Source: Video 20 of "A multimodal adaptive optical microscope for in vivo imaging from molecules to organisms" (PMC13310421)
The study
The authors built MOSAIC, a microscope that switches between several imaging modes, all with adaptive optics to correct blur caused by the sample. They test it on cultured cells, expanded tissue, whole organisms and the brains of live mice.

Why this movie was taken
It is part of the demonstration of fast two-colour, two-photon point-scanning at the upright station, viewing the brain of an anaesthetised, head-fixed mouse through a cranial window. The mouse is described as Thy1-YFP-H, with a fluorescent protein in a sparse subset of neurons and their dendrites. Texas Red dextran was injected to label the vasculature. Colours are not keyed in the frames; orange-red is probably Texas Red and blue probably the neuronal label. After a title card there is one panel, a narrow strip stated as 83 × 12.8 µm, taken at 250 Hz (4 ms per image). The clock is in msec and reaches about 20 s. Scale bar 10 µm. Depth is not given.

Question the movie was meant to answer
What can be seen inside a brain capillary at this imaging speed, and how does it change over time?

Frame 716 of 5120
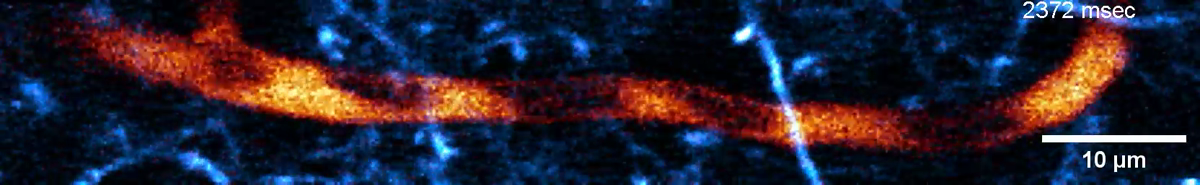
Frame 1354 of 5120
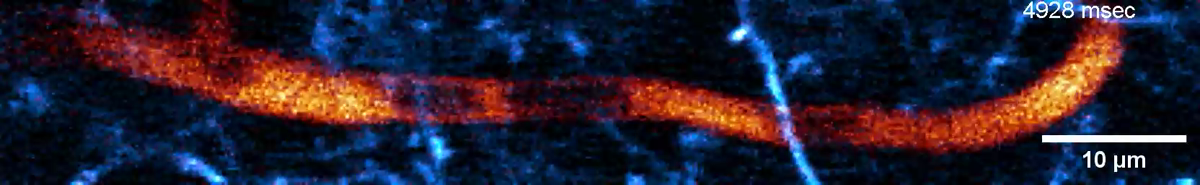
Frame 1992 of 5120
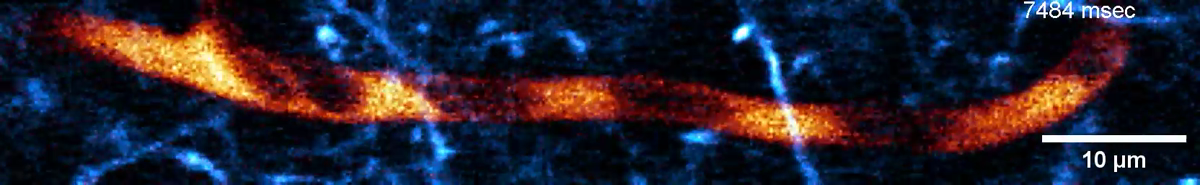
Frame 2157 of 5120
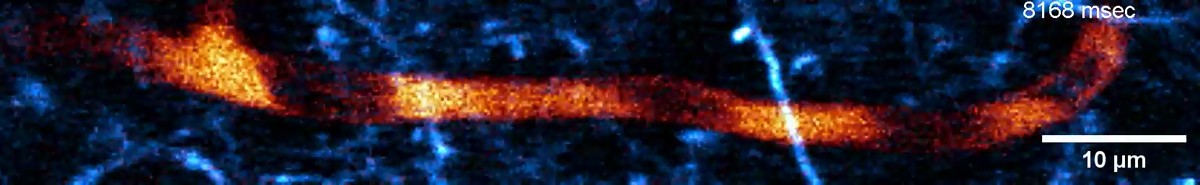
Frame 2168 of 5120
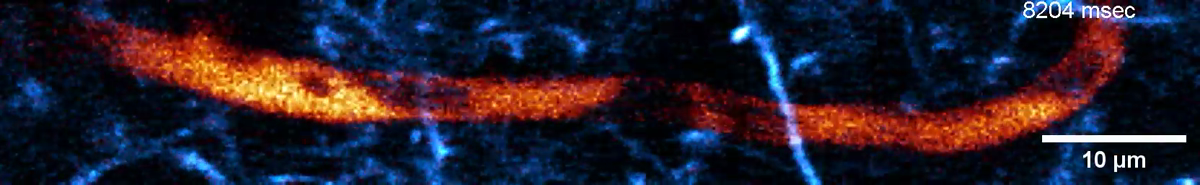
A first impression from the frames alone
One-sided red-cell lane: cells ride the branch-side wall, plasma the opposite wall, a pattern expected of a dividing junction. Seen: just past the junction, dark cell-sized gaps lie against the branch-side wall and a tapering dextran-filled layer runs along the opposite wall (140, 1328, 2480, 5396, 5972, 7160, 9860, 11804, 13568, 15008, 17060, 18248, 19400 ms). The notes found the reverse almost never, and the side did not depend on which arm was bright. They left the junction type open. Established: at a dividing junction the near-wall fluid on the branch side is drawn into the branch, so core cells end up beside the apex wall of the other daughter, while the parent's cell-poor layer persists on the far wall. Where two streams merge, their inner cell-poor layers meet, so a plasma layer nearer the middle is often expected. Inference: the stable side preference, and the notes' finding that main-arm contents forecast the capillary while the branch mouth does not, lean toward the branch draining the main arm. That would make this a view of plasma skimming cell by cell. A lumen this narrow may not obey wide-vessel rules, and plasma running from the branch mouth to the opposite wall (17564 ms) also fits a feeding branch.

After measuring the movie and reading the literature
Red cells hug branch-side wall after capillary junction
In one mouse brain capillary, red cells just past a side branch run along the wall nearest the branch far more often than the other wall (426 against 20 of 554 sampled frames), leaving plasma on the far wall; whether the branch takes blood away or adds it was not settled.

The one-sided lane is there; its cause is not established. The test that would decide it, following cells inside the branch at 4 ms, could not be run because only every ninth frame is available. The substitute, a flow balance, did not show more flow in the main arm than in the capillary (0.91, range 0.70-1.07; 1.06, range 0.88-1.31).

What is seen: in this single capillary, red cells appear as dark gaps in dextran-filled plasma moving right from the junction. Just past it the gaps lie against the branch-side wall and plasma stays on the far wall. The branch side was darker in 426 of 554 sampled frames and the far side in 20; a stricter rule gave 171 to 0. A weaker bias of the same sign runs along the whole vessel (for example 216:7 and 55:7), so the side alone is not special to the junction. The strength is: about 70% of dark frames are one-sided at x=285, against 11-22% far downstream and 15% upstream. The far-wall layer begins at the upstream lip of the mouth and fades as the lumen narrows from nearly 4 µm to under 3 µm. Width is therefore probably part of the cause.

Why the branch may drain the main arm: the downstream corner of the mouth is dark 67% of the time, against 40% at the upstream corner, and a published simulation puts crowding at the apex of a dividing junction. Main-arm content forecasts the capillary 36 ms later; distal branch content does not. In the authors' 4 ms panels, one plasma slug reaches the mouth and the branch then brightens outwards.

What goes the other way: the flow balance; the mouth of the branch adds to the forecast (partial t about 3); no transit from main arm to distal branch was found; cells do not dwell at the corner longer than chance; the far bend also raises the count (131:4). I put draining at about 50%, feeding at 25%, geometry or optics at 25%.

The first reading needs one correction: the side never flips, but the pattern's frequency depends on the branch (44% against 12%). Cell spacing could explain that, so I draw no direction from it.

The paper shows the gaps in Supplementary Fig. 24d without discussing the lane. Apex crowding, recentring and uneven partition are known. This is one clear example of a known kind; the 250 Hz data could settle the direction.

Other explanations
1. The branch feeds the capillary (about 25%). For: flow ratio near or below 1 and the proximal mouth forecast; frame 2134 looks like a dark branch stream above a bright main-arm lane; cells turning in from the branch could also crowd the downstream corner. Against: the distal branch forecasts nothing, and the upstream corner, the converging tip under this reading, is not cell-poor. A weak feeder is not excluded.
2. Geometry or optics with little branch flow (about 25%): cells about as wide as the narrow lumen leave a layer where the lumen is a third wider; the bend or an oblique focal plane sets the side. For: the layer's extent is close to the widening, x 180-470; the branch side is inside the bend at x 300-380; the far bend of the same sense, x 900-990, also has a raised count (131:4 against 55:7 just before it); the same-sign bias runs along the whole vessel. Against: the peak is at x about 245, where curvature is low (0.009 per µm), the bend at x 765 is as sharp (0.037) with only 49 of 264 dark frames one-sided, and the opposite bend at x 660 does not flip the side.
3. Pure artefact (under 5%): row-scan skew is inferred at under 1 µm; shading is divided out; drift is small. A constant offset in the side measure is possible and does not account for the junction excess.

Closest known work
PMC4735796 (opened, passages), nearest: 2D simulation of arteriole-like dividing and converging junctions; cells collect and slow at the dividing apex, a cell-free region lies at the tip of the confluence. Same: corner crowding. Differs: simulated, wider vessels.
PMC13351919 (opened, passages): in vivo lingering at arteriole bifurcations, with cells inferred to migrate from the apex wall to the centre downstream. Same: apex-side start, then recentring. Differs: known dividing direction, position inferred from speed. I found no dwell beyond chance at 36 ms sampling.
PMC9191662 (opened, passages): kilohertz two-photon red-cell flux at two diverging cortical capillary bifurcations in the mouse, one daughter plasma-only. Same: preparation and question. Differs: flux counted; lane side not described in the passages read.
PMC6750893 (opened, passages): velocities at 70 mouse cortical bifurcations; no lane side in the passages read.
PMC4065105, PMC5038815 (abstracts only): uneven haematocrit in bifurcating microchannels; plasma separation based on enhanced cell-free layers downstream of bifurcations.
Left as new: one in vivo example, in a lumen under 4 µm, of a fixed-side lane and its length.

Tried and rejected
- Branch direction from shifts in correlation peak along the branch: distal peaks within noise.
- Flow balance from travel times and widths: interval spans 1, method about 20% off.
- Lingering at the apex: dark runs match chance.
- Unsampled 4 ms frames: the viewer returns only every ninth frame.
- Distal-branch anticorrelation with the branch-side lane at x=300, and the 44% against 12% contrast, as evidence of direction: both set aside, since cell spacing may produce them.
- Proximal mouth content as evidence of feeding: set aside, since one slug can span mouth and junction.
- Video 19 as a control: no time-resolved capillary flow.

